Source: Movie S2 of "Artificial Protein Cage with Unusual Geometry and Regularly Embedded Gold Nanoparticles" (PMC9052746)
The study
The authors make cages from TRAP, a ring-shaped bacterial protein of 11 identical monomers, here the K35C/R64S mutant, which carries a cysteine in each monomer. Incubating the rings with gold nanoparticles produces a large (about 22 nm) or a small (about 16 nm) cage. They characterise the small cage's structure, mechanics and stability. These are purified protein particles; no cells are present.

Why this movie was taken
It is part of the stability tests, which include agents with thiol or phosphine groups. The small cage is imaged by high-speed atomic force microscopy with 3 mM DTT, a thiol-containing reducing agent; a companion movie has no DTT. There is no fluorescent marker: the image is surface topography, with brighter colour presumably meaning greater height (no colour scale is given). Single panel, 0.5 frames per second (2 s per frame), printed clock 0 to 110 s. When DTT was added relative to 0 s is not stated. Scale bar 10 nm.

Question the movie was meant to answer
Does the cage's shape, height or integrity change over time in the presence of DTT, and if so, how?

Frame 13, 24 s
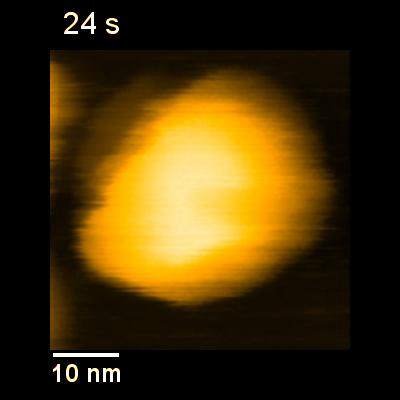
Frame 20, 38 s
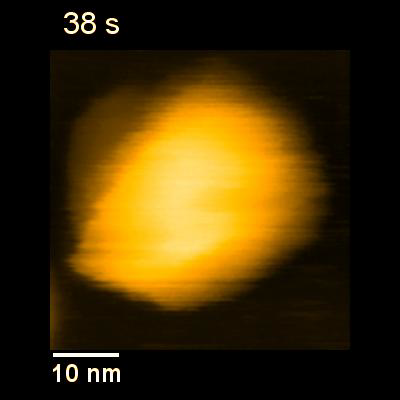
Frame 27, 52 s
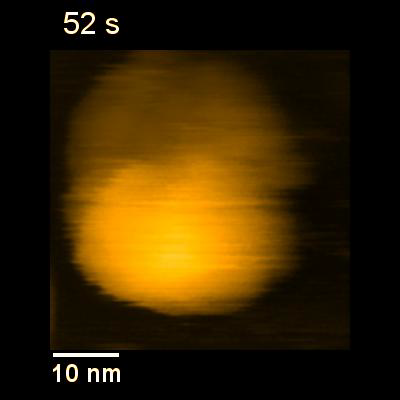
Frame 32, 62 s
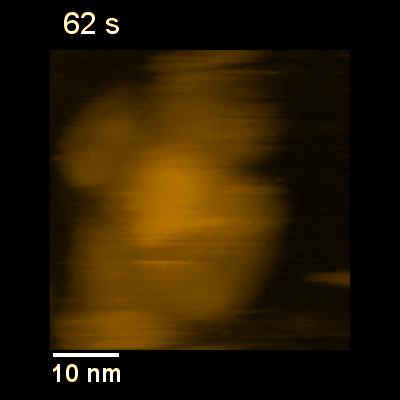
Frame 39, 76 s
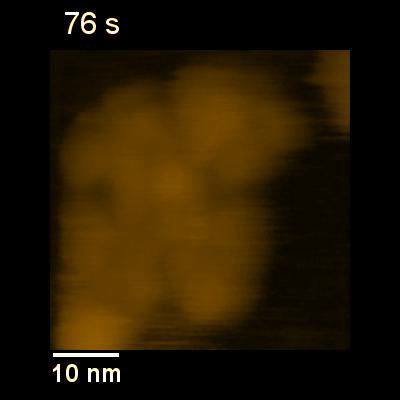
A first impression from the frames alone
After a long quiet period in DTT the cage fails in a few large steps, not by gradual thinning. Seen: the cage stays one tall particle to about 40 s. A shoulder then drops at 44-48 s, about half the shell is low by 50 s, the other half collapses over 54-62 s, and only a low layer remains from 68 s. Known: thiols compete for gold(I)-thiolate links, and a related TRAP cage falls apart in DTT under high-speed AFM (PMC9585630). Inference: many redundant gold links can be lost silently until the shell passes a stability threshold, then rings leave cooperatively in blocks. The half that stands for roughly 8 s after the first collapse would be a metastable partial shell, which is unusual to see directly. One tip strike on a weakened shell is the main alternative.

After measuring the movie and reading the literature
Cage falls patch by patch in reducing agent
In the one gold-linked protein cage filmed in a reducing agent, the shell sank to a single ring-thick layer over about 25 seconds, with one side falling abruptly about 12 seconds before the other while the middle sank steadily; whether the microscope tip helped is untested.

What cannot be tested comes first: this is one cage, with no stated DTT addition time and no change of tip force, scan direction or dose. Cause and mechanism stay open.

The small TRAP cage is a shell of twelve protein rings held together by gold. In 3 mM DTT 1 of 1 filmed cage ends as a flat layer. Without DTT 0 of 1 does: it keeps its tall area over 102 s whenever it is in view.

Heights come from the published 0-16 nm bar. The cage is about 14.5 nm at first and 13.5 nm at 28-42 s. That wait is not a measured lag, and it is disturbed: at 18 s the height signal jumps, outlines sharpen, and the neighbouring particle goes by 28 s, faster than drift explains.

The fall takes about 26 s. Summed over the particle it is close to a ramp, preferred over one to four steps in 12 of 12 fits, though by only 6-7 BIC units in the narrowest. Locally it is mixed: two of four patches drop abruptly, 5 nm at 50 s and 4 nm at 62 s, and two sink steadily. The half left standing loses nearly 3 nm between 50 and 60 s. So "one side, then the other" holds for this cage; "not gradual" is only half right.

Did the tip help? The upper region vanishes along a scan line, the wall left at 52 s lies within about 2 nm of it, and the fall follows the scan axis. Against this, the edges are no sharper than ordinary cage edges before the collapse, and any sudden event would draw a straight edge. Tip help on a shell loosened by DTT is my best inference, about 50%. The tip alone is less likely: imaging was below 100 pN, the indented cage broke near 0.9 nN, and the single control survived. But gentle repeated scanning dismantles adenovirus (PMC3595926).

Rings leaving in blocks is not shown. The footprint does not shrink and the residue is near one shell thickness, which fits settling in place, limited by tip broadening and film from the neighbour.

Fig. 1f already prints the tall, half-collapsed and flat states without discussing timing. A related cage disassembles in DTT within 120 s (PMC9585630). New is only a one-cage timing: a sinking partial shell for about 10 s. To decide: rotate the scan, vary force and dose, and film many cages from a known addition time.

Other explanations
1. DTT-driven patchwise failure, tip only a witness: about 20%. For: edges no sharper than normal. Against: the order follows the scan axis and the surviving wall lies near the scan line.

2. Reader's model (silent loss of redundant links, stability threshold, blocks of rings leave; metastable half shell): about 15%. For: two patches fall abruptly 12 s apart; cage tall until about 42 s. Against: whole-cage loss is ramp-like in 12 of 12 fits; two of four patches ramp; the standing half loses about 3 nm before falling; footprint does not shrink, so departure is not shown; no DTT time zero, so no lag.

3. Mainly mechanical damage or tip change, DTT incidental: about 13%. For: the 18 s z-offset, sharper outline and loss of the neighbour come first, and that loss is not only drift; indentation without DTT leaves a low residue; adenovirus is dismantled by scanning at about 100 pN (PMC3595926). Against: 0 of 1 no-DTT cage is damaged, a single particle.

4. Display or splicing artefact: about 2%. Background stays at G 7-10 through 40-66 s; Fig. 1f uses one bar; z-offset frames excluded.

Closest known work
Nearest opened: PMC9052746 (source): same movie; four frames of the collapse printed, no kinetic analysis.

PMC9585630 (opened): TRAP S33C gold cage, HS-AFM in DTT (text 10 mM; legend and Methods 1 mM), disassembled within 120 s, DTT at t = 0, height profiles. Same chemistry and method; different cage (20 rings); the passages read describe no patchwise or half-shell stage.

PMC3595926 (opened): repeated AFM scanning at about 100 pN dismantles single adenovirus particles stepwise. Same: real-time stepwise shell failure. Differs: virus, purely mechanical, far slower.

PMC5684232 (opened): HS-AFM of two-step disassembly of the proteasome alpha7 double ring; attributes complete dissociation to tip disturbance. Different complex and trigger.

PMC3368135 (mechanical disassembly of single virus particles, kinetic intermediates): title only, from the a check reference list; could not be opened.

PMC8512669 (abstract only): TRAP-cage breaks apart with cellular reducing agents.

Left as new: only the timing, in one cage: two patches abrupt 12 s apart, two gradual, total loss ramp-like.

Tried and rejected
- Whole-cage steps: ramp preferred in 12 of 12 fits. Positive control: the same test picks steps at 50 and 62 s in two local patches. Narrowest margin 6-7 BIC units, and frames are not fully independent.
- Temporal blending as source of the ramp: ramp survives 0, 11 and 14% de-blending.
- Row-jump size as proof of tip strikes: failed; collapse frames do not exceed pre-collapse frames. I lowered the tip-assisted reading from 65% to 50%.
- Row-jump comparison with the control: jumps of 10-13 nm at 69-81 s coincide with the cropped black border as it drifts, so they are not usable; elsewhere 0.4-0.8 nm.
- Neighbour loss as drift only: rejected.
- Rings leaving in blocks: footprint does not shrink. Weak, because the neighbour's film is included and tip broadening is large (about 33 nm wide for a cage of about 17 nm).
- Ring count in residue: lobes visible, not separable; no count claimed.
- Lag after DTT: not measurable.
- Control replay: second half of the file is identical, counted once.

